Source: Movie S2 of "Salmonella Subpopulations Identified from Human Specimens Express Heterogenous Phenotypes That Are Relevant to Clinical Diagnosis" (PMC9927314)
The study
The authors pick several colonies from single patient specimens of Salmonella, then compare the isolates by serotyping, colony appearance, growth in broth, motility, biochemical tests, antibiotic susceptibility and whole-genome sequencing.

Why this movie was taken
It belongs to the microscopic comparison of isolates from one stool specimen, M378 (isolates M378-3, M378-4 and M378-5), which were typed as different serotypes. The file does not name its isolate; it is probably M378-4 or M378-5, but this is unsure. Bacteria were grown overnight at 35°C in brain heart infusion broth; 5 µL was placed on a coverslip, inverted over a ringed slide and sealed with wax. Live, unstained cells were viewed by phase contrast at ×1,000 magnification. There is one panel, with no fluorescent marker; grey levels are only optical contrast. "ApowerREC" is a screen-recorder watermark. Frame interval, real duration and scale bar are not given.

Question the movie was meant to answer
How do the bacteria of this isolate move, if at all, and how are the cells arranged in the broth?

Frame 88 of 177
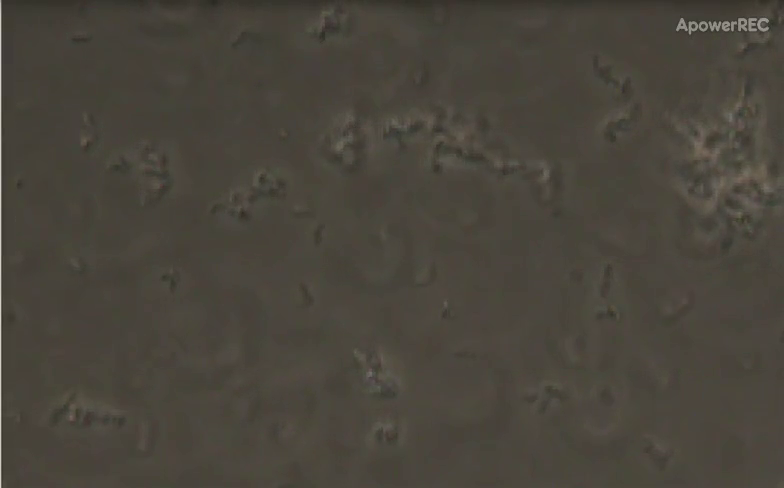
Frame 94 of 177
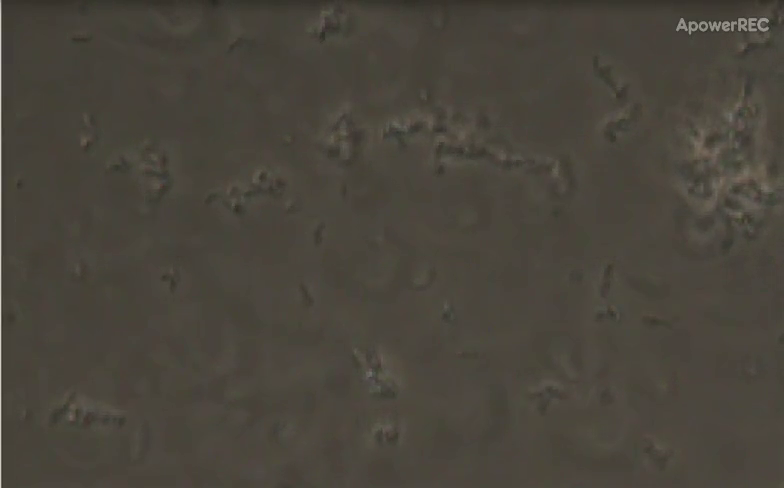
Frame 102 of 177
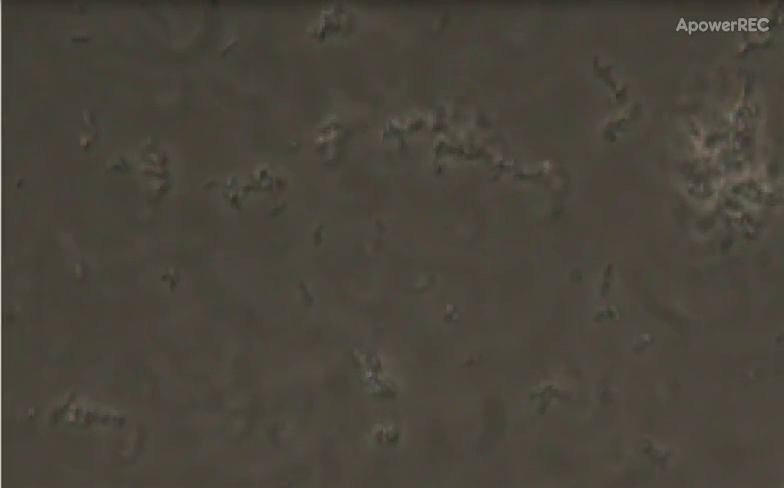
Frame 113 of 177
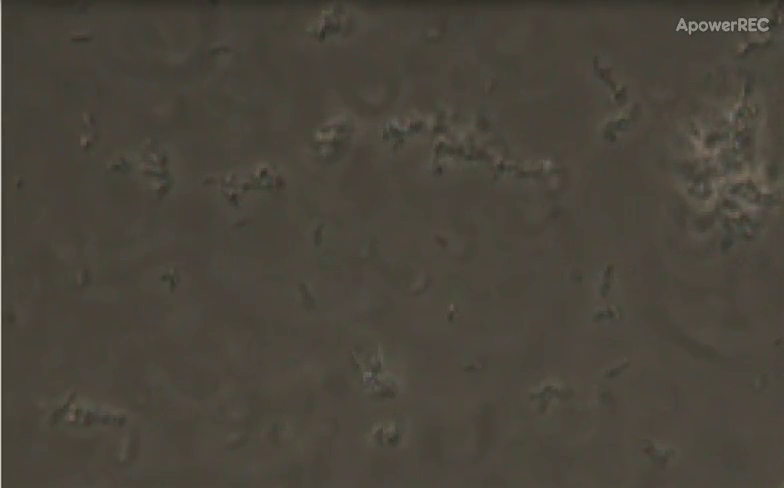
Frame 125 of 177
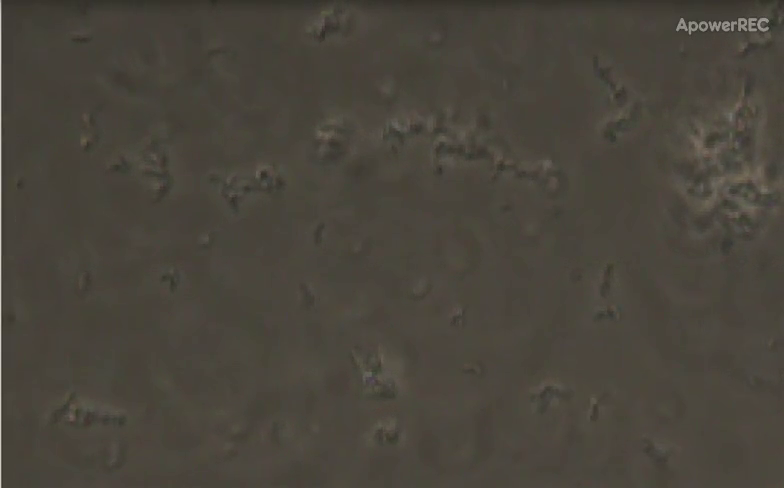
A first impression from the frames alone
Body axis and path curve together in one direction, as in flagellated swimming close to an interface. On the best-seen leg the cell is first upright, then slanted, level, and tilted upward, while its course turns in the same order. In other work, peritrichous swimmers near a wall or a free surface circle with a fixed handedness, because the body and the flagellar bundle counter-rotate. A passive rod in a curved current would also be carried round, but its axis need not stay along the path. The piece from the large aggregate keeps turning without relation to its course and serves as a passive comparison in the same film. Continuous alignment with steady one-way curvature is therefore stronger evidence for flagellar drive than persistence alone, though one arc cannot establish handedness.

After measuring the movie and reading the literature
One Salmonella cell swims a curved path
In a culture made mostly of clumps, one Salmonella cell swims along a smooth arc with its body turning as it goes, as flagellated bacteria commonly do near glass, although its body points about 29 degrees off its direction of travel and other swimmers curve both ways.

The movie shows M378-4, the clumping isolate: its first frame is the field printed with a 10 um bar in Fig. S1B. The authors report few motile cells there. The question was whether one of those cells swims as a flagellated bacterium near a surface, shown by body and path curving together. Depth, image orientation and a non-motile control are not available, so the role of a surface is untested.

The arc, one cell in one movie, is real. A dark rod emerges from beneath a defocused group at frame 92, passes below the branched group and reaches its tip near frame 130. Its 24 distinct positions, plus two read by eye, fit a circle of 109 px, about 18 um, with 2.3 px scatter, against 17.6 px for a line. The body turns from upright to tilted up in step with the path (slope 1.09, r = 0.94). In Movie S1, 41 of 59 turning segments do likewise.

The claim of alignment is wrong. The body lags the direction of travel by about 29 degrees, by two axis measurements. In S1, 51 of 59 turning segments stay within 20 degrees, and only 2 of 104 segments hold a steady offset of 25 or more. In this movie the comparison is mixed: of two other fast movers, one points along its course (+2) and one reads -23. The lag may therefore be real or partly a property of this small, compressed image.

A current is a poor explanation. An attached rod near the path is still, and defocused bodies drift slowly down or down-left while the cell crosses to the right. The first reader's passive comparison is unsafe: the piece from the large aggregate moves 156 px net past near-still neighbours and may be motile.

Handedness does not help. Movie S1 has 46 anticlockwise and 26 clockwise turns above 40 degrees, 25 and 19 once a cluster of probably recounted tracks is removed. A second swimmer here turns the opposite way. The drop was pressed between two glass faces, which would give opposite senses, so mixed turning neither proves nor refutes surface swimming.

I conclude that this is ordinary swimming, almost certainly flagellar, with curvature probably due to nearby glass. The paper reports the motility but, in the text and figures I examined, not the curvature. Curved Salmonella tracks on glass are already published, with circle fits, and E. coli arcs of similar radius at an air surface. Only the body lag is unexplained, and it would need many cells at known depth before it meant anything.

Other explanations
1. Passive rod carried by a curved current. Against: nearby particles do not follow the arc; drift is slow and down or down-left. For: those blobs are at other depths, so a different thin layer is not strictly excluded. Likelihood 0.04.
2. Curvature without a surface: rotational diffusion or an off-axis bundle in bulk. For: a steady body offset fits an off-axis bundle; arcs both ways in S1; no depth known. Against: 2.3 px from a circle over some 90-120 degrees. Likelihood 0.28.
3. Hydrodynamic guidance around the branched group, which the arc skirts at about 60-80 px (10-13 um) before ending at its tip. Against: several body lengths away, and S1 has similar arcs with no clumps. Likelihood 0.08.
4. Tracking, codec or repeat artefact. Arc: 0.02 (repeats removed, two axis methods agree). Size of the 29 degree lag: about 0.3, raised because a second S2 mover reads -23, although the third reads +2 and S1 does not show it.

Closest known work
Nearest: PMC3406100 (opened, passages): Salmonella Typhimurium follows right-handed curved tracks on glass, attributed to rotation of the body against the surface. Same: genus, curved flagellar swimming. Differs: many cells, known surface; here one arc, depth unknown.
PMC9325389 (opened, passages): circle fits to Salmonella swimming atop glass; median radius about 39 um for singlets, 96 um for doublets. Same: circular paths. Differs: larger radii.
PMC5822344 (opened, passages): E. coli at an air-liquid interface, 14% clockwise, mean R 24.4 um; cites clockwise at solid walls. Same: arcs of similar radius. Differs: species and interface.
PMC6126814 (opened, passages): Salmonella body wobbling, the bundle pushing the body off axis; a lead for the 29 degree lag, not a match.
PMC4438609 (abstract only): simulations, handedness depends on wall slip. PMC1367060 (tried, not in the open collection).
Left as new: only the steady body lag in one cell, and that may be a measurement effect.

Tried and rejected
Handedness in S1: an anticlockwise excess for turns >50 degrees (33 v 12, p = 0.0025) fell to 17 v 10 (p = 0.25) outside one cluster of tracks where a few cells are probably counted repeatedly. Other filters disagree: 44 v 20 (p = 0.004) for long tracks without a straightness limit, 17 v 16 and 26 v 25 for straight ones, which exclude strong arcs. Not claimed, and not ruled out.
That the lag belongs to this cell alone: weakened by the S2 mover at -23.
Mover at frames 138-149 as the same cell continuing its circle: heading about 57 degrees and opposite turn do not continue the curvature; identity unknown after the cell reaches the branch tip at frames 130-131.
Tracking of two more S2 movers (frames 31-44, 38-47) failed; an earlier linker gave offsets of -9 and -15. Poor template matches (correlation <0.75) for defocused blobs at frames 106-111 were not relied on.

